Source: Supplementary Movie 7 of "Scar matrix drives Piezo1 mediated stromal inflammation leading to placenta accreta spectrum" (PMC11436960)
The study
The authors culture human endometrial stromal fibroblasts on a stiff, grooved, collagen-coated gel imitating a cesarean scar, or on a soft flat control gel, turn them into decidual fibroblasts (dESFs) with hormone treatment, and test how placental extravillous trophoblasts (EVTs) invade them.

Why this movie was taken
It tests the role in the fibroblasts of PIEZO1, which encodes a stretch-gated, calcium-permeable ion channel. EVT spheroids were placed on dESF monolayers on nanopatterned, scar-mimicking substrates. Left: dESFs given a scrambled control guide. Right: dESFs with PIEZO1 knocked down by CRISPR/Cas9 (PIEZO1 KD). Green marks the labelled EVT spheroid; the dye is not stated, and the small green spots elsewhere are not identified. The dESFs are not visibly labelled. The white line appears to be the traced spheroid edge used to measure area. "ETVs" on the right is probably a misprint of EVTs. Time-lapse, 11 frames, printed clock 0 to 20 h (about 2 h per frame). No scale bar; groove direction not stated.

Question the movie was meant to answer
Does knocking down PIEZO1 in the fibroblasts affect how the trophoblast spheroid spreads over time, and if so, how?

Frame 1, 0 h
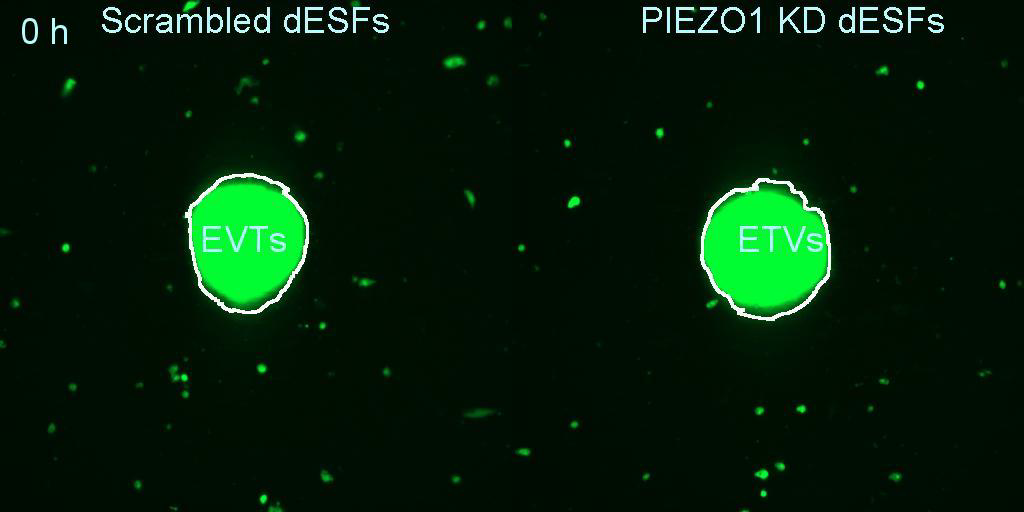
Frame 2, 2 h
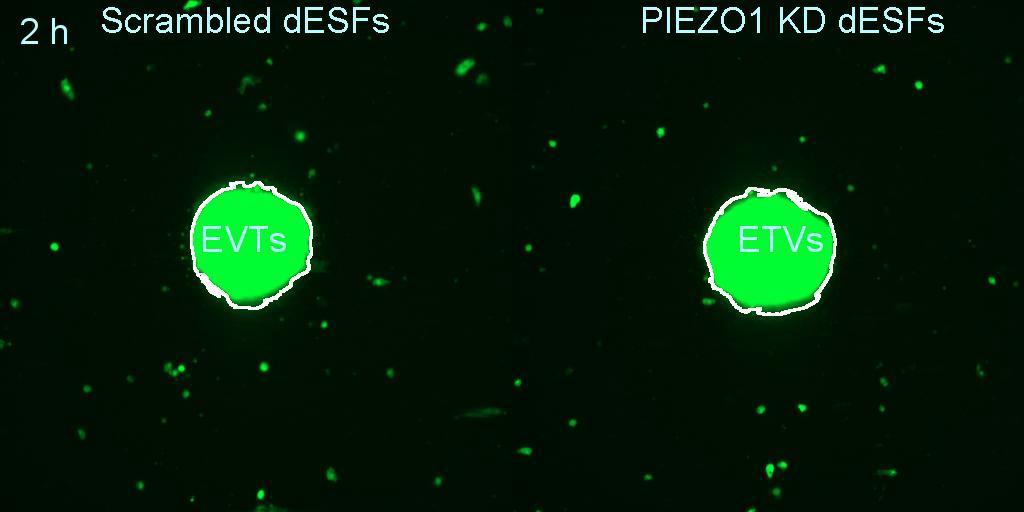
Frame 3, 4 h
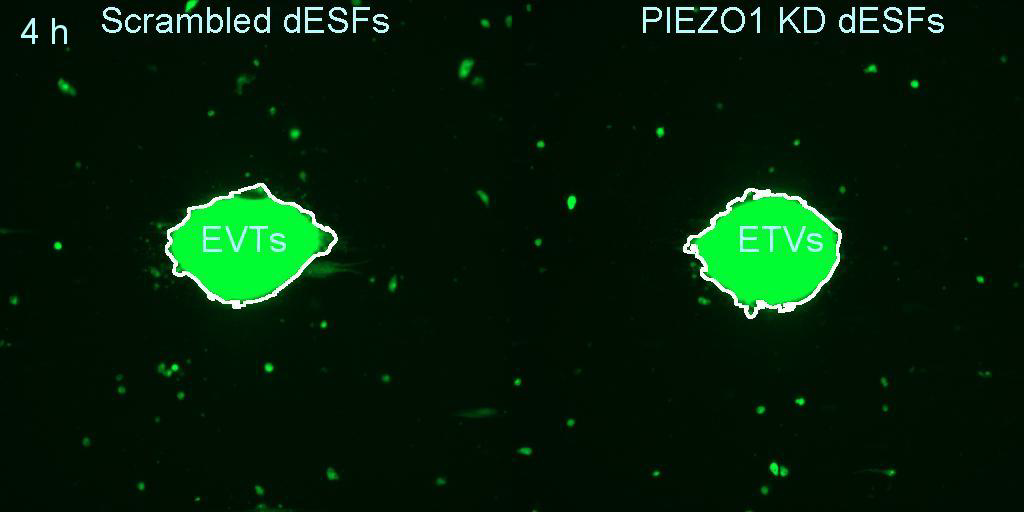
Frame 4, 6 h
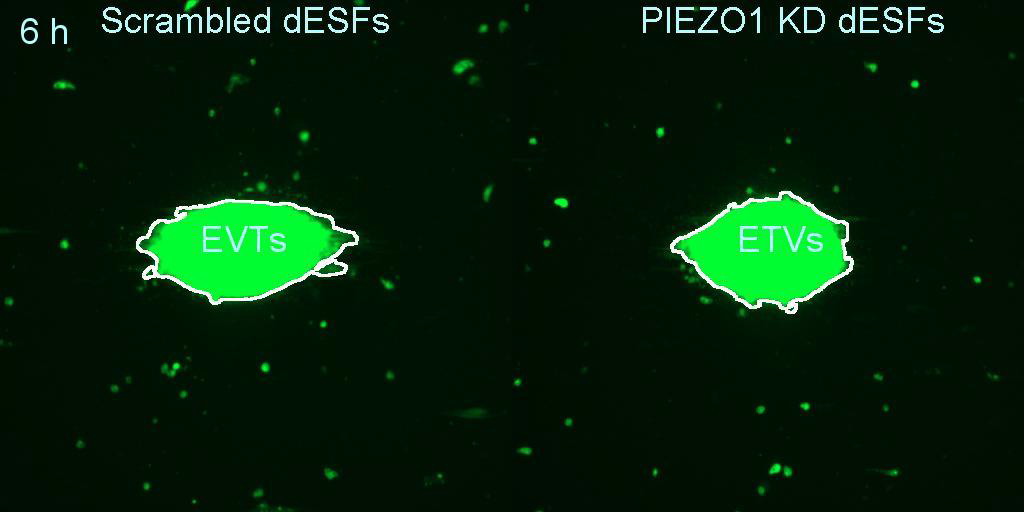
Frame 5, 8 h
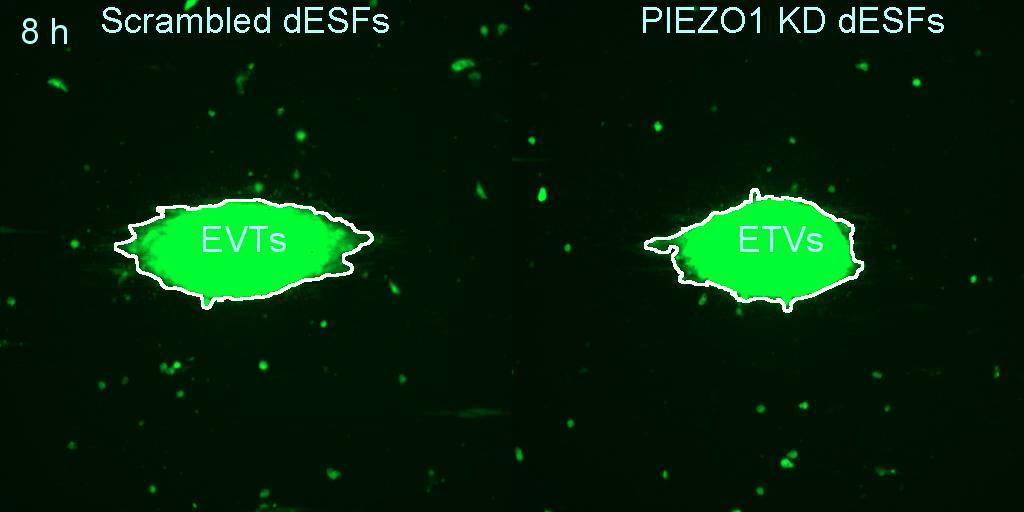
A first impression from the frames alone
PIEZO1 knockdown in the stroma mainly weakens an early squeeze-and-stretch step; outline lengthening is nearly matched afterwards. Seen, estimated from the outlines: between 2 and 6 h the control spheroid lengthens about 1.8-fold and narrows across the axis by roughly a fifth. The knockdown lengthens about 1.4-fold and narrows by only about a tenth. About three quarters of the final difference in absolute length exists by 6 h. From 6 to 20 h the two outlines add similar length (knockdown roughly 90% of control), and from 10 to 20 h about equal length. Inference: fibroblast PIEZO1 may matter most while the intact EVT mass is deformed like a droplet pulled along one axis, and less for later outward migration. This moves the critical window earlier than the 10 h given in the summary and links it to flank narrowing. The late equality needs caution because the trace omits more dim outgrowth in the control.

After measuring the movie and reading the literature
Knockdown stroma slows the whole trophoblast spreading course
In this one pair, a placental cell ball on PIEZO1-depleted uterine fibroblasts starts stretching later and passes through much the same shapes at roughly half the pace, rather than clearly losing one early squeezing step, and single pairs for two other gene knockdowns lag in the same direction.

An EVT spheroid on grooved, fibroblast-covered gel flattens and stretches along one axis. The first reader proposed that fibroblast PIEZO1 matters chiefly for an early squeeze-and-stretch at 2-6 h. Deciding tests are missing: replicate spheroids, finer sampling, timed inhibition. This is one spheroid per arm, and cause is untested.

The early lag is real in this pair. From 2 to 6 h the traced control lengthens 1.81-fold and the knockdown 1.37-fold. It survives removal of the drawn line: the knockdown adds 0.40-0.57 of the control's length, against 0.84-1.14 between scrambled controls. By 6 h, 57-77% of the final gap exists.

Two details weaken. Narrowing is delayed rather than lost: 8-12% against 15-20% at 2-6 h, but 21-23% against 24-27% over 0-8 h. Late equality depends on the edge chosen: from 6 to 20 h the knockdown adds 0.96 of control length on the trace but 0.80-0.85 at lower thresholds, just under the control-control range of 0.91-1.32.

A slower course describes this better than one lost step. Knockdown length resembles the control curve at about half pace, better than an early-only deficit at 3 of 3 edges. Width agrees better at matched length than matched time in 6 of 6 comparisons. At equal relative length the knockdown is about half as fast. Delayed onset probably contributes.

Some measurements go against this. At 10-12 h the knockdown is slightly wider than control at matched length in 6 of 6 comparisons. Early-only was tested only with a fixed 6 h switch. If speed falls with elapsed time rather than length, the early-window reading regains ground.

The lag is not particular to PIEZO1: NFKB1 and MAFG pairs lag too, 3 of 3 knockdowns. NFKB1 is weakest: one length measure shows no lag, two width comparisons favour matched time, and amplitude scaling fits equally or better at two of three edges. A shared cause such as lower IL-8 and G-CSF is inference.

The paper reports the end result, about 2.7 against 2.4 in normalised area; I found no time course for this assay in the figures and passages read. Related papers use 24 h or daily points. The movie's own areas at 20 h, 2.07 and 1.68, lie below the plotted points, perhaps because those are later. The knockdown also starts 7% larger.

Plotting width against length for the existing 10 and 13 spheroids would decide.

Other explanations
1. PIEZO1 acts on a distinct early squeeze-and-stretch step (first reader): about 18%. For: 2-6 h ratio 0.40-0.57, later ratios nearer 1; KD slightly wider at matched length at 10-12 h. Against: width largely catches up by 8 h; slow clock fits better 3 of 3; lag also in NFKB1 and MAFG pairs.
2. Delayed attachment or onset, then normal spreading: about 10%. For: speed centred on 2 h is 3.2 vs 12.8 px/h and peaks at 8 rather than 6 h. Against: pure delay fits worst (rms 0.18-0.26) and peak speed is lower (13 vs 20 px/h). A delay is probably part of the slow course.
3. Spheroid-to-spheroid or starting-size differences, or choice of pair: about 12%. For: one pair; KD starts 7% larger; relative spreading falls with starting size in another system (PMC11942067); at 20 h S/S0 2.07 and 1.68 lie below all points in Fig. 4C, though a later end time could explain that. Against: the gap is large in absolute pixels, controls agree early (0.84-1.14), all three KD pairs go the same way.
4. Tracing or display artefact: rejected for the early PIEZO1 lag (survives T20 and T40); kept as a reason to doubt late equality.

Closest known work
Nearest: PMC11436960 (source, opened): same spheroids, less area at the end with PIEZO1, NFKB1 and MAFG KD. Left as new: only the timing and the width-length path, from one pair per gene.
PMC12373941 (passages opened): HTR8 spheroids on anisotropic hESF or dESF monolayers at 24, 48, 72 h; decidualization raises resistance. Same assay type; daily points; no PIEZO1 or early window in passages read.
PMC9485834 (passages opened): nanopatterned front assay with MKL1 silencing in dESFs, 0 and 24 h. Same stroma question; not spheroids or early kinetics.
PMC11942067 (passages opened): Piezo1 activation of the spheroid's own cells lowers spreading (2 vs 24 h), and spreading falls with starting size. Different cells manipulated, no grooves; relevant as a size confound.
PMC5394287 (abstract only): aligned cues direct single-cell migration through anisotropic traction.
PMC5691206 (abstract opening only): cell-aggregate spreading without stroma.

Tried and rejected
Pure delay: rms 0.18-0.26 for PIEZO1. Early-only deficit with fixed 6 h switch: worse than slow clock in 9 of 9 fits. Amplitude scaling: worse in 7, equal in 1, better in 1 of 9 (NFKB1). Thresholding with the white line left in: returned the trace at nearly every threshold, so it was inpainted. T80, T150, T215: length stalls or falls as the control thins and dims, so not used for late growth; at T80 the 20 h gap shrinks to 12 px by 4 SD. Share of gap by 6 h for NFKB1: unstable (-6.5 to 0.98), not interpreted. HTR8 movies as control: spread roughly round, not comparable.

